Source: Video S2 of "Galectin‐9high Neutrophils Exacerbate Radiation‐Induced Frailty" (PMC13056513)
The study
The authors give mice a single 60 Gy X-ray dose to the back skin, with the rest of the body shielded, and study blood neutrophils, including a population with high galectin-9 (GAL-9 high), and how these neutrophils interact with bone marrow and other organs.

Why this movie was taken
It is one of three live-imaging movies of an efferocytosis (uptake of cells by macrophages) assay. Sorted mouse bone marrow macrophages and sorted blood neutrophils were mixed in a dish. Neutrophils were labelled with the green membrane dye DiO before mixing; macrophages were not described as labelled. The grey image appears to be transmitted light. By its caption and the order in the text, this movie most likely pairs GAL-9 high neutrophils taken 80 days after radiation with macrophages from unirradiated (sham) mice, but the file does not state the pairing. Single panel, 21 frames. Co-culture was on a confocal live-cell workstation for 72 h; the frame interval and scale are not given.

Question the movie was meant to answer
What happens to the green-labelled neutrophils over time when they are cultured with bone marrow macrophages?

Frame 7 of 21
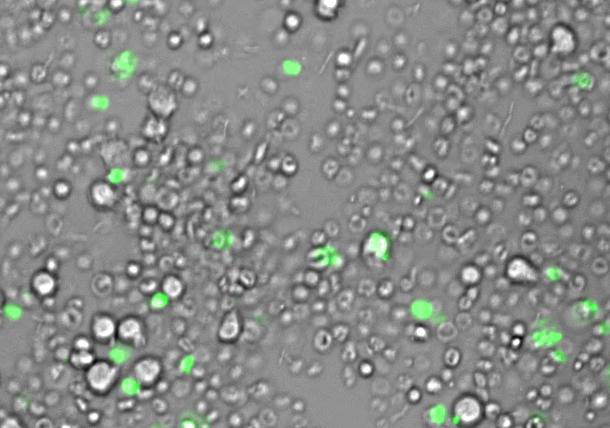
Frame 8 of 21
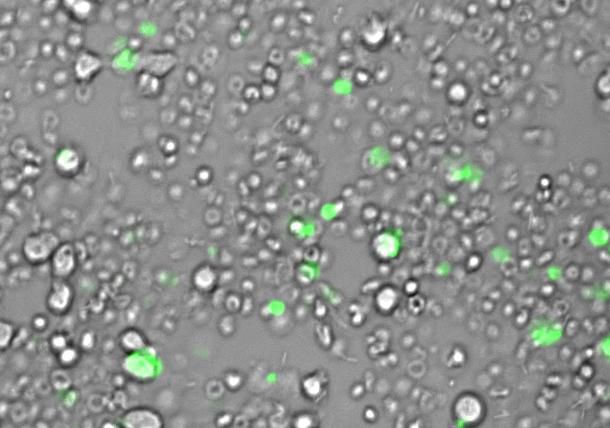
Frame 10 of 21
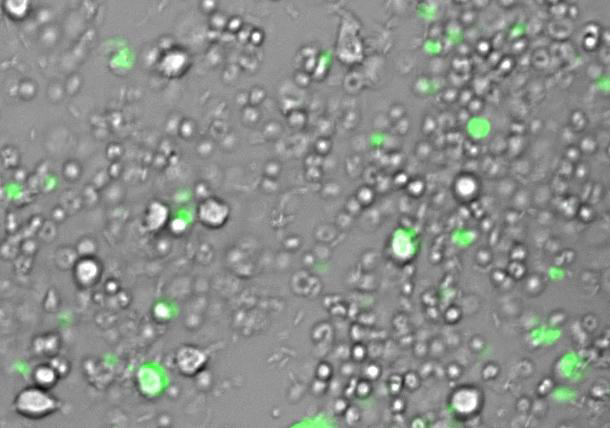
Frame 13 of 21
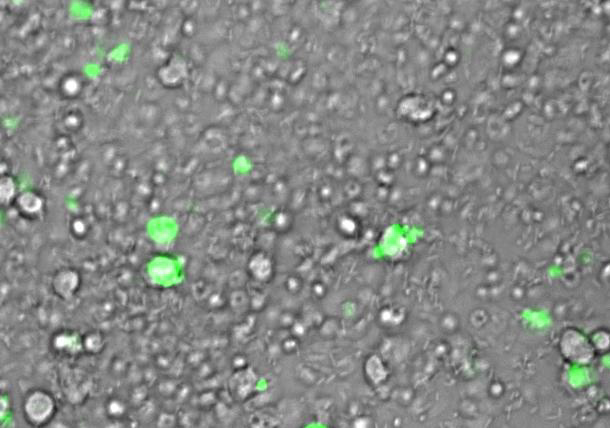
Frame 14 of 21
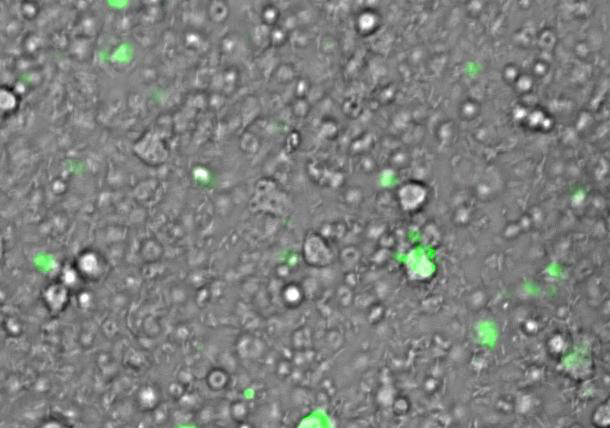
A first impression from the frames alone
Thin rods appear, multiply and fill the field: probable bacterial overgrowth in the efferocytosis assay. Seen: sparse rods by frame 7, more in 9-12, dense fine texture from 13, and an almost uniformly granular, darker background by 18-21. Established: bacteria activate phagocytes, shorten or alter neutrophil survival and can lyse cells. Inference: multiplication fits bacteria better than debris, and late frames may report an infected or dying culture rather than efferocytosis alone. The background does not mention this.

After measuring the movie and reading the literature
Bacteria-like rods overgrow the cell-eating assay
In two of three films meant to show macrophages eating neutrophils, thin rods that look like bacteria appear partway through and increase, so the later frames of those two films may record a contaminated culture; no test of what the rods are exists.

What is untested comes first. Nothing in these files identifies the rods: no stain, culture, sequencing, scale bar or tracked division. That they are bacteria is inferred from shape and rising number.

What is seen is firm. Early frames of Video S2 show large round cells, green neutrophils and many small discs with clear fluid between them. At frame 6 there is one thin segmented filament, and at frame 7 about a dozen thin straight rods. I then inspected hits from a detector of isolated rods: 0 of 28 from frames 1-5 were rods, 8 of 26 from frames 7-9 were (labels visible, not blind). Hits rise from 13 at frame 13 to 34 at frame 21, as the background becomes grainy and dims.

Raw numbers do not mark the onset. Frame 7 gives 11 hits, inside the earlier range of 5-12, and background texture is lowest in frames 7-12. The onset is a judgement of shape. The texture jump at frame 13 is abrupt and may include a focus change.

Rods recur in 1 of the 2 other movies. Video S1, the sham/sham control, shows them clearly: about 12 of 14 hits inspected from frames 17-18 were rods, against none clear of 14 earlier, and hits rose from 10-20 to 57 before dropping to 7 in the last frame. Video S3 shows haze and fibrous bits late but no resolved rods and no rise. So the claim covers two of three movies and no wider group of experiments.

Bacterial contamination is the best explanation, about 85%. Debris probably adds to the late grain; fibres could explain the first filament but not many similar short rods.

The paper describes sorting, dye and 72 h co-culture; the passages, Figure 4P-R and supplement legends I read do not mention contamination. Klebsiella infection lowers uptake of mouse neutrophils 2-3 fold, and unplanned contamination is known to alter primary cultures, so a confound is plausible. It is not shown here. Green area in S2 falls mostly after frame 13, from 0.75 to 0.16, but in S1 and S3 texture and green area are uncorrelated, and S1 loses green before rods are obvious.

This is an experimental artefact and a caution, not new biology. Frames before 6 in S2 and before about 15 in S1 are the safer ones to compare, and the assay should be repeated with verified sterile cultures.

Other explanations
1) Debris or lysis products (about 8% as main cause; likely part of the late grain). For: blob-like cells fall from about 600 (f1-7) to 386 (f21). Against: clean uniform rods in f7-9 before that loss, and in S1.
2) Fibres, NETs, crystals or membrane tethers (about 4%). For: the f6 filament; fibrous bits in S3. Against: repeated short rods of similar size, segmented pairs, rising number.
3) Focus or display change (about 1% for the rods; larger for late texture). For: one-step texture jump at f13; S3 hits and texture jump with focus at f6-8. Against: discrete rods in two movies.
4) Edge-on disc-like cells (about 1%): present from f1, thicker and brighter.
5) Fungal or other rod-shaped microbes (about 1%): not excluded by shape; no branching seen.
6) Bacteria added on purpose: none is described in the Methods for this assay; peptidoglycan is used elsewhere in the study.

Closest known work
Nearest in kind: PMC3439989 (opened in passages): unintended bacterial contamination of primary human granulosa-lutein cultures, missed by light microscopy, altering growth and hormone output. Same: contamination changes a primary-culture readout. Different: cells, detection by electron microscopy, no efferocytosis.
Nearest in assay: PMC6181436 (opened in passages): Klebsiella-infected mouse neutrophils are taken up 2-3 fold less by macrophages; deliberate infection. PMC12229712 (opened in passages): P. gingivalis makes macrophages internalise live neutrophils; deliberate, opposite direction.
PMC5064327 and PMC2292684: abstracts only.
What is left as new: only that rods appear in 2 of 3 videos of this paper. No correction or comment turned up in one search. No new biology.

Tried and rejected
Hessian ridge counter: 33-64 false hits per S2 frame before f7, and in S1 the same density at f1 (425) as f17 (424); it failed its positive control and is not used. Oriented line filter: separates late from early S2, misses f7, only weakly separates S1. Isolated-rod detector: finds the visible S1 rods (57 at f18 against 10-20 early) and the late S2 rise, but not the f7 onset by number; a check, its first run, returned no output. Fixed pattern rejected. Simple dimming as the cause of green loss rejected: 95th percentile of above-threshold green is 117-127 in f1-12, 129-170 in f13-20 and 111 at f21, while objects fall from 34 to 11. A link between rods and green loss across movies: not supported, S1 and S3 show no correlation.

